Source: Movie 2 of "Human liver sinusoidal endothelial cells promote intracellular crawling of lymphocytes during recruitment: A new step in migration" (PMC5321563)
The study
The authors perfuse human lymphocytes over cultured monolayers of primary human hepatic sinusoidal endothelial cells (HSECs), isolated from liver tissue, and use live confocal microscopy to study how lymphocytes interact with and cross the endothelium.

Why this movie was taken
It follows the endothelial layer itself during lymphocyte perfusion under shear stress (0.05 Pa). The HSECs were prelabelled with CellTracker Green CMFDA, a cytoplasmic dye (green), and stimulated with the cytokine TNFα (if this is Movie 4 instead, with TNFα plus IFNγ). Lymphocytes carry a violet CellTracker dye (shown blue in the companion movie), but that channel is omitted here, so they are not directly visible. Single panel, 50 frames, 63× objective. The frame interval is not stated, and the first and last frames show no clock or scale bar.

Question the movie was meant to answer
What, if anything, happens to the endothelial cytoplasm over time while lymphocytes are perfused over the monolayer?

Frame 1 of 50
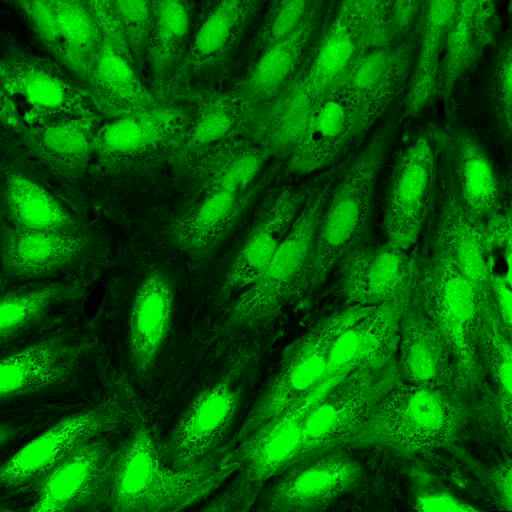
Human hepatic sinusoidal endothelial cells form a monolayer here, standing in for the lining that separates slow sinusoidal blood from hepatocytes. In other work, such endothelium binds lymphocytes through ICAM-1 and VCAM-1, and they then cross either between endothelial cells or through a cell body (PMC6681381). CellTracker Green reports where the endothelium's dye-accessible interior lies: cell esterases activate it (PMC6119597) and thiol conjugation traps it. A lymphocyte, which lacks this dye, should appear as a dark shape if it presses into or enters a cell, so the experiment asks whether the cytoplasm deforms, opens and recovers.

At this point the layer looks intact and well spread, with elongated, closely apposed cells. Dye is strongest in the nucleus and thick perinuclear body, fading into thin lamellae that are probably attenuated cytoplasm. Fine perinuclear dark specks are probably dye-excluding vesicles, lipid droplets or other organelles.

The larger voids differ in kind. In the companion recording of this same sequence with the lymphocyte channel (Movie 1), dyed cells fill the sharp oval beside the spindle-shaped cell and much of an irregular void between mid-layer cells, so these are probably places held by lymphocytes. The rounder voids against nuclei carry no lymphocyte dye and are probably vacuoles or lipid droplets. Another lymphocyte lies stretched along the cleft between two adjoining nuclei above mid-layer.

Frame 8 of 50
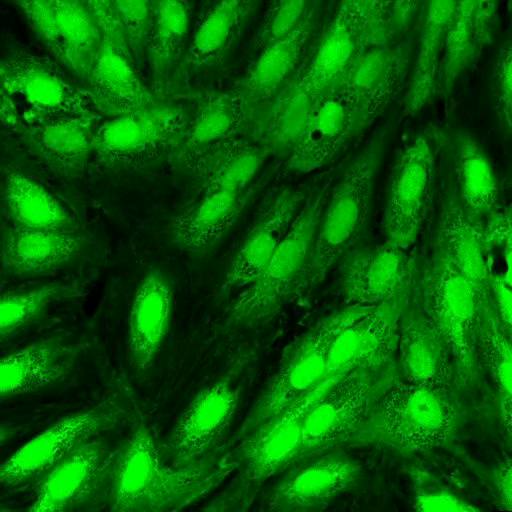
The endothelium holds its form over this interval while lymphocytes crawl over or under it: the cells keep their positions, outlines and neighbours, and no cell-sized opening appears in their cytoplasm. TNFα-treated endothelium is therefore not visibly retracting or rounding under flow here, although without the frame interval this says little about its longer-term stability.

The companion recording of this same sequence (Movie 1) shows what is hidden here. The lymphocyte stretched along the cleft between two adjoining nuclei shortens, then slides across the lower nucleus, which keeps its shape and most of its CMFDA. The dark cleft stays after the lymphocyte has left it, so it is mainly the boundary between the two nuclei rather than a dent made by the lymphocyte.

The larger voids stay put. The oval in the thin sheet keeps its stationary dyed lymphocyte, so persistence there means an arrested cell, not an empty gap. The round voids beside nuclei remain free of lymphocyte dye, as vacuoles or lipid droplets would. Perinuclear specks become fainter in several cells at once, which points to a slight change of focus rather than organelle traffic.

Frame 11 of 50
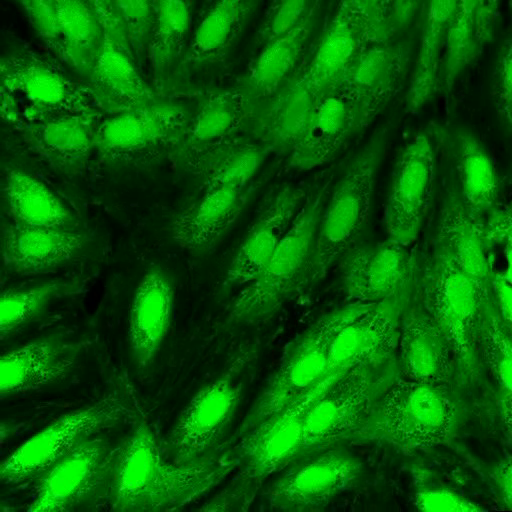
The endothelium gives its first local sign of a lymphocyte: a small dark pocket opens beside the lower of the two adjoining nuclei above mid-layer, and CMFDA there falls by about a fifth by frame 10. In the companion recording of this same sequence, the lymphocyte that slid across this nucleus now sits exactly over the pocket. By frame 11 lymphocyte and dark line have shifted together into the junction between the nuclei. The lymphocyte is therefore probably pressing cytoplasm aside as it squeezes past. The pocket is much smaller than the nucleus, so this is a shallow displacement rather than a cell-sized pore, and one optical plane cannot say whether the lymphocyte lies above, below or inside.

Elsewhere the cells keep their outlines and neighbours, and no edge retracts. Dye changes little overall, so nothing suggests leakage from a damaged cell. The layer as a whole shifts slightly, which is drift rather than migration.

The round voids move with their host cells and keep their places beside nuclei, as vacuoles or droplets should. Perinuclear specks soften further in separate cells at once, again a small focal change.

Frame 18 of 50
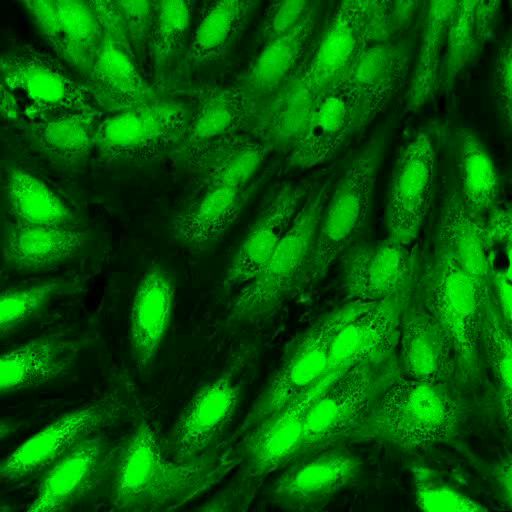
The endothelial cytoplasm recovers locally. The pocket beside the lower of the two adjoining nuclei refills to its earlier CMFDA level by about frame 14, as the companion recording of this same sequence shows the lymphocyte moving off it and back across the nucleus. A similar shallow dimming, by roughly a quarter, crosses the thin margin of a brightly loaded cell near the edge of the layer around frames 14 to 16, where another lymphocyte lies, and has largely reversed by frame 18. Both look like cytoplasm being pressed thinner and flowing back, without lasting damage to the cell.

At the scale of whole cells nothing changes: shapes and neighbours hold, and no cell-sized opening forms. The round voids beside nuclei, which carry no lymphocyte dye, stay in place as vacuoles or droplets would.

Perinuclear specks become crisper again in many separate cells from frame 13. The thinnest lamellae dim slightly and their fine streaks fade, with no cell body pulling back. The crispness and loss of streaks change abruptly together, so video compression and perhaps focus explain them better than organelle movement or thinning cytoplasm.

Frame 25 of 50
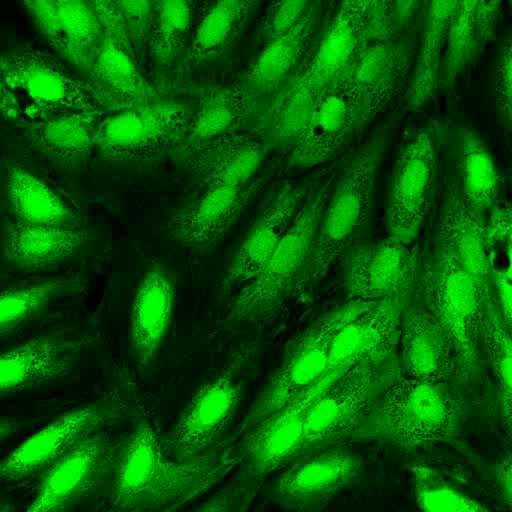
The endothelial layer still shows no large-scale response halfway through the recording. Its cells keep their shape and contacts, and no cell-sized opening forms or closes in their cytoplasm. TNFα-treated endothelium is therefore holding its spread form under this shear, with no sign of general contraction or dye-releasing damage.

This is not for want of lymphocytes. In the companion recording of this same sequence, a strongly dyed one that has been crawling across the thin sheet toward the paired mid-layer nuclei turns back around frames 21 to 25. The dim lamella beneath it keeps the same CMFDA with the lymphocyte present as just before or after, so it passes without measurably displacing that cytoplasm.

The round voids remain beside the same nuclei and carry no lymphocyte dye, which favours vacuoles or lipid droplets. The oval in the thin sheet still holds its stationary dyed cell, probably an arrested lymphocyte.

The thin lamellae lose a little more signal and fine texture, in a step at the last frame, but the cell bodies beside them do not retract. Compression of this weak signal contributes, so the loss need not mean that cytoplasm is thinning.

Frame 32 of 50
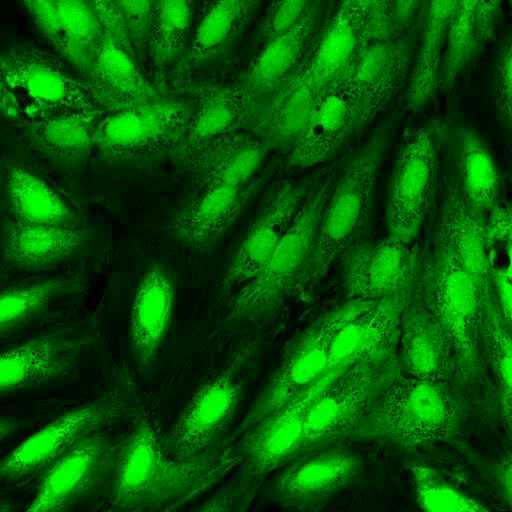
The endothelial layer still shows no large-scale response to perfusion: cells keep their outlines and neighbours, and no cell-sized opening forms or closes. The companion recording of this same sequence shows the lymphocyte in the thin sheet now crawling back away from the paired mid-layer nuclei, and the lamella along its path keeps its CMFDA. The round voids hold their places beside the same nuclei, without lymphocyte dye, while the oval beside the spindle-shaped cell remains occupied by its stationary dyed cell.

Within the cell bodies, the dye-excluding specks keep about the same contrast from cell to cell. They are probably vesicles or lipid droplets, and nothing indicates that TNFα and flow are making them accumulate. The large round bodies beside nuclei also keep their size.

The lamellae dim a little further while the nuclei hardly change, and no cell body pulls back, so there is still no evidence of retraction. Slight focal rise or bleaching could account for this.

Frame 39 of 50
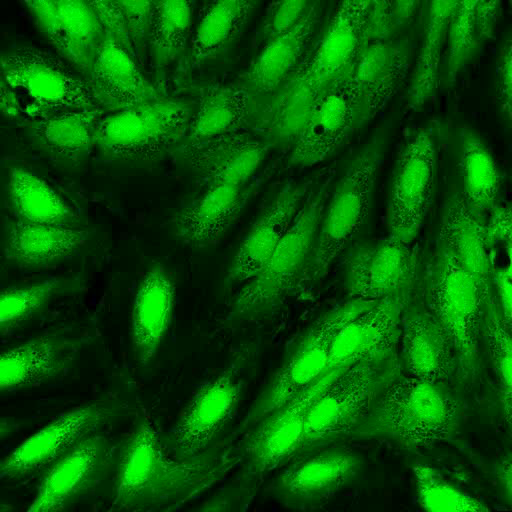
The endothelium continues to tolerate flow and crawling lymphocytes without a large-scale cytoplasmic response. The cells keep their outlines and neighbours, and none opens and reseals a cell-sized pore. CMFDA falls by about 4% across the layer, proportionally most in the thin lamellae, so this is gradual fading rather than dye escaping from one damaged cell.

The oval in the thin sheet persists, although its edge is softer against the very dim lamella. Its persistence does not argue against a lymphocyte: the companion recording of this same sequence still places a stationary dyed cell in it, probably one arrested there rather than completing a crossing. The round voids beside nuclei still carry no lymphocyte dye and remain more likely vacuoles or lipid droplets.

The dye-excluding specks keep about the same contrast around the nucleus with the prominent void and beside the paired nuclei in mid-layer, and fade in a peripheral cell. That uneven pattern fits slight tilt or local organelle movement and gives no sign of vesicles building up.

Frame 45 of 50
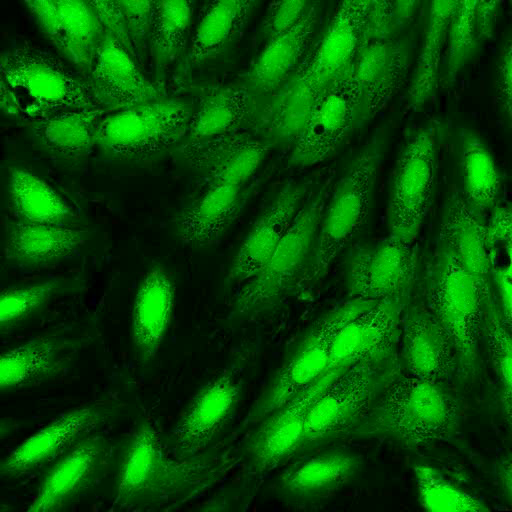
The endothelium yields locally again. Toward the end of this interval a dark crescent opens along one side of a nucleus in the upper corner of the layer, with CMFDA there falling by more than a third from frame 43. In the companion recording of this same sequence a lymphocyte lies in the crescent, so it is probably pressing the thin cytoplasm aside as it moves between the nucleus and the neighbouring cell. The nucleus keeps its general shape, and the opening is smaller than the nucleus.

Another lymphocyte makes a useful contrast. It crawls in from the edge of the field and reaches an elongated cell by frame 45, yet the cytoplasm it has crossed keeps its brightness. Contact alone therefore need not displace much endothelium.

Elsewhere the layer remains spread and connected, and the round voids stay beside the same nuclei. The narrow dark slit beneath the paired mid-layer nuclei and the dark patch within one nucleus stay much as they were. CMFDA dims faster, by about 10% across the layer, most in the thin lamellae. No cell edge retracts, so bleaching, focus or compression is likelier than thinning or leakage.

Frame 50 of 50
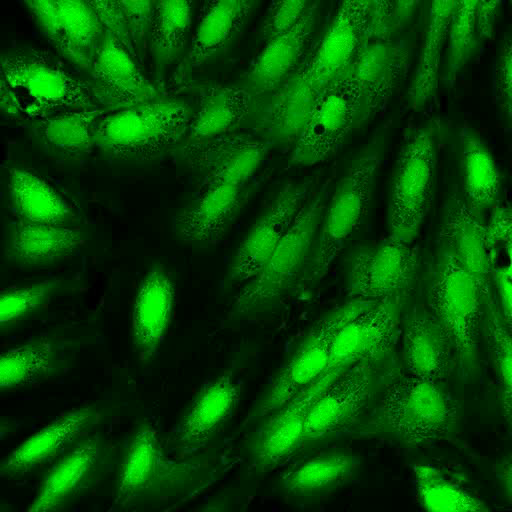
The endothelium ends the recording spread and connected, with only small, short-lived yielding around some lymphocytes. In the upper corner the crescent beside the nucleus partly refills while a rounder dark pocket opens in the adjacent cell, deepest at frames 46 to 47 and partly recovered by frame 50. The companion recording of this same sequence shows the lymphocyte moving from one site to the other, so cytoplasm probably flows back behind it.

A faster lymphocyte meanwhile crosses an elongated cell, passing over or under its nucleus between frames 45 and 48. The nucleus and cytoplasm keep almost the same CMFDA and outline, which suggests that it crawls along a surface without entering the cell.

No cell retracts or abruptly loses its dye. The layer fades by a further 7% or so, most in the lamellae, with blocky loss of texture that points partly to compression. The round voids keep their places beside the same nuclei and never carry lymphocyte dye, so they behave as vacuoles or lipid droplets; the oval in the thin sheet keeps its stationary dyed cell.

TNFα-treated HSECs therefore accommodate crawling lymphocytes without general contraction. One optical plane still cannot show which of these lymphocytes actually crossed the layer.

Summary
Sinusoidal endothelial cells line the liver's slow-flow vessels. In other work, lymphocytes bind such cells through ICAM-1 and VCAM-1, then cross between or through them (PMC6681381). Trapped CMFDA marks the endothelial interior, so a lymphocyte displacing cytoplasm should leave a dark imprint that later refills. The companion recording, Movie 1, shows these same frames with the lymphocyte channel, which confirms that this is Movie 2 (TNFα alone) and shows where the lymphocytes are.

From frame 1 to frame 50 the monolayer stays spread and connected; no cell rounds up, retracts or abruptly loses its dye. Round voids beside nuclei keep their place and size and carry no lymphocyte dye, so they are probably vacuoles or lipid droplets. The sharp oval in the thin sheet and much of an irregular mid-layer void are instead filled by stationary cells carrying lymphocyte dye.

The cytoplasm yields only locally. A small pocket opens beside one of two adjoining nuclei at frames 9 to 11, losing about a fifth of its signal, and refills by about frame 14. A crescent and then a pocket open near a nucleus in the upper corner from frame 43, lose more than a third, and partly recover by frame 50. In each case a lymphocyte lies in the dark site. The notch between the adjoining nuclei is mainly their boundary, because it remains after the lymphocyte has left it. CMFDA fades by about a quarter overall, fastest after frame 39 and most in thin lamellae; bleaching, focus and compression may all contribute. Without a frame interval, these changes have no real-time rates.

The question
The endothelial cytoplasm stays largely undisturbed while lymphocytes crawl across it. With the lymphocyte positions taken from the companion recording, endothelial signal where a crawling lymphocyte lay was within about 1% of the same place without it, and only about 0.1% of that area lost more than 30%. The same comparison in the TNFα plus IFNγ recordings (Movies 3 and 4) found such losses in roughly 30 to 35% of the area, with dark channels plain to see, so large displacement would have been detected. The exceptions here are the few shallow, brief pockets described above. The comparison leaves out stationary lymphocytes such as the one in the oval, and rests on one field per condition and one optical plane. It therefore cannot say whether a given lymphocyte is above, below or inside a cell, or how many crossed.

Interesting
1. The pockets open beside nuclei and close as the lymphocyte moves on, whereas another lymphocyte crosses a nucleus at frames 45 to 48 with no dimming. Perhaps the first squeeze beneath or between cells and the second crawls on a surface. In other endothelial cultures, T cells under the layer deform nuclei substantially when A-type lamins are reduced (PMC4800500). I am confident of the dimming and its overlap with lymphocytes, not of depth. Fast z-stacks with membrane and nuclear-envelope markers would test this.

2. The oval beside the spindle-shaped cell matches a stationary dyed cell in every sampled frame. It could be a lymphocyte lodged in a gap, one that has displaced a very thin lamella, or a dead cell. A junction marker and a viability dye, with recording begun before perfusion, would separate these.

3. Neighbouring cells differ strongly in CMFDA and fade unevenly: some nuclei lose about a quarter of their signal by the end and others under a tenth. This may reflect thiol content, cell thickness, or a tilting focal plane. The difference is clear, but its cause is not. A volume dye imaged in stacks beside CMFDA would test it.

